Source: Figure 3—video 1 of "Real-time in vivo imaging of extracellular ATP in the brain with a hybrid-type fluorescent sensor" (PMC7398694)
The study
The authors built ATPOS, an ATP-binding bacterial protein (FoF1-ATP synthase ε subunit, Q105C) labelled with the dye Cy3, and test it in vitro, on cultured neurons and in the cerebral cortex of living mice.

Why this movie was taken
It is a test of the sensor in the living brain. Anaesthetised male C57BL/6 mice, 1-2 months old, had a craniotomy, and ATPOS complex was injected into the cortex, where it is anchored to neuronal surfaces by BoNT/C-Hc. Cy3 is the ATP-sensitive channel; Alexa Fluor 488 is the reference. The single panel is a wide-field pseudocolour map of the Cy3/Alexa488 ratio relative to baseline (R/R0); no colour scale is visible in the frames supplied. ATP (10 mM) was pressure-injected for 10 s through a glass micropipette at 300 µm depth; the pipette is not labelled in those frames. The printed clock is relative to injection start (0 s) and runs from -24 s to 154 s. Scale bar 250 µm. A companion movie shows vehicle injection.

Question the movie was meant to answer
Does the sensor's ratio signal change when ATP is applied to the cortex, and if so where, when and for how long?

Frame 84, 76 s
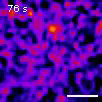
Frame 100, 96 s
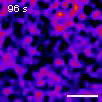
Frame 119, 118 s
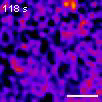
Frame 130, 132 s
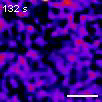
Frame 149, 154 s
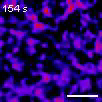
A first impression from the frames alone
The stimulated cortex falls below its surroundings after the response and stays there to the end. Seen: from about 84 s the former zone is below surrounding cortex in every reading noted, and broken dark areas reoccupy the same site at 96, 102, 108, 114, 122, 128, 134 and 144 s. Only part of this is upward drift of the surroundings, because the centre also sits at the bottom of the display range more often than before the puff. The vehicle movie has no match at mid-field. Known: ATP unbinding should return the ratio to baseline, and resting extracellular ATP is usually low, so little room exists to go below it. Inference: adenosine-driven vasodilation absorbing more Cy3 than Alexa 488 light, sensor loss, selective Cy3 bleaching or change in the ATP-bound state, or fluid displacement. A biological version would be a local vascular or metabolic after-effect of an ATP load.

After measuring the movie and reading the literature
Small late dip after an ATP puff
In the one ATP-puff movie available, a spot about 200 µm wide at the puff site ended about 0.9% lower in sensor ratio than distant cortex in all 28 of the last 28 time points; the cause is untested and the paper's average of 18 trials shows no such dip.

Three things limit this finding. There is one ATP-puff movie. The raw Cy3 and Alexa 488 channels and an ATP-insensitive control are not available. And the paper's mean of 18 ATP trials returns to the vehicle trace without any undershoot. What follows describes one trial.

The puff raises the sensor ratio by 7.5% in a patch about 345 µm wide, and the rise fades over about 80 s. The first reader saw the patch then sink below its surroundings. It does: it is below its ring in 35 of 36 frames from 84 s. But the whole patch only returns to its starting value while the field drifts up by 0.6-0.7%, and the same region of the vehicle movie is also somewhat low, by 0.2-0.3%. About half of the wide deficit therefore has a match without ATP.

The inner part is different. With surface vessels masked, cortex within 50 µm of the response centre ends 1.17% below distant cortex (28 of 28 frames) and 0.52% below its own baseline (27 of 28); within 100 µm the figures are 0.87% (28 of 28) and 0.21% (22 of 28). At the vehicle tip the late differences are 0.10% and 0.02%. Of 56 small discs tiled over each field, one in the ATP movie, at the response centre, and none in the vehicle stays low throughout the last minute. Against this, none of 14 larger discs on a coarse grid falls below its own baseline, and the vehicle tip dips by a similar amount once, at 84-98 s.

The cause is untested. The ratio responds to blood: it rises late along the vehicle's surface vessel by 1.6% against 0.6% elsewhere, and no haemodynamic correction appears in the methods read. I favour a local vascular or optical after-effect in this trial (45%), but the vessel signal has the opposite sign and masking surface vessels does not remove the dip, so this remains inference. Chance drift is about 22%, a fluid or sensor disturbance 20%, a true fall in extracellular ATP 10%, selective bleaching 3%. A nanomolar or so of resting ATP would leave room for a real fall (my estimate from the affinity), so it is not excluded, but nothing supports it.

Figure 3B stops at 86 s, before the dip. The nearest paper opened shows haemodynamic contamination of inert and sensor fluorescence in cortex; what remains new is only this small, single-trial late low. Repeat puffs with separate dye traces would decide it.

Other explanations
1. Trial-specific slow drift, motion or focus that happens to fall at the site: about 22%. For: n = 1; flat group mean; a vehicle wide-zone deficit of -0.2 to -0.3%; a brief vehicle dip of similar size; patchy late map. Against: 1 of 56 ATP discs and 0 of 56 vehicle discs show a sustained dip, and the one is at the response centre; late map split-half r 0.90 and 0.74.

2. Sensor or fluid effect (displaced complexes changing the background fraction, or free Cy3 sensor lost relative to Alexa-streptavidin; stoichiometry may vary): about 20%. For: small, centred, no significant inner recovery, survives vessel masking. Against: vehicle injection leaves no lasting inner dip; losing intact complexes alone should not change the ratio.

3. True fall of extracellular ATP below rest: about 10%. For: with Kd about 150 nM and two-fold range, a 0.5-1% drop needs only about 1-1.5 nM resting ATP (my estimate). Against: no independent support; flat group mean; no ATP-insensitive control.

4. Bleaching specific to ATP-bound Cy3: about 3%. Illumination was field-wide; no evidence for it.

5. Slow unbinding, or clipping creating the dip: rejected. Off-rate is 2 s^-1, and slow unbinding would leave the ratio high; clipping hides depth.

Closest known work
Nearest opened: PMC12119086 (opened, passages): haemodynamic occlusion changes fluorescence of inert GFP and of GRAB sensors in mouse cortex. Same confound; differs in sensor, single channel, no ATP puff. Left as new: only a small local late low in a two-dye ATP-sensor ratio after a puff, in one movie.
PMC7398694 (opened; source): same experiment; group mean returns to a slightly raised baseline, no dip reported.
PMC6971292 (opened by keyword): papaverine puffs in cortex; cites Cai et al. (JoVE 2019) on vascular responses to local ATP ejection by micropipette. Cai was searched for and not found, so not read.
PMC7877454 (opened by keyword): P2X-GCaMP ATP sensors; no relevant undershoot passage.
PMC12454696 (abstract only): microglial CD39 makes adenosine that dilates cerebral vessels; a possible route, not measured here.
PMC6372613, PMC5679667 (abstract openings only): other ATP sensors, no undershoot mentioned.
Nine searches found no report of a post-puff ATP-sensor undershoot in cortex.

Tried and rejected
Repeated frames: 59 exact repeats removed before counting.
Upward drift alone: explains the wide zone's failure to stay above baseline, not the inner fall below baseline.
Wide-zone deficit as ATP-specific: narrowed, because the same ROI in the vehicle is -0.22% to -0.31%.
Clipping: medians and a censored fit deepen the dip.
Surface vessels inflating the surroundings: masked, dip persists.
Chance position: 1 of 56 ATP and 0 of 56 vehicle discs; the earlier overlapping scan put the ATP minimum 4-8 px from the zone centre for the full shape and at the centroid for a small disc. Frames are autocorrelated, so frame counts are not independent tests.
100 µm discs on a coarse grid: 0 of 14 below baseline, against a broad absolute dip.
Recovery by the end: ring contrast weakens, inner trend not significant.
Stimulation movies: cannot test it.

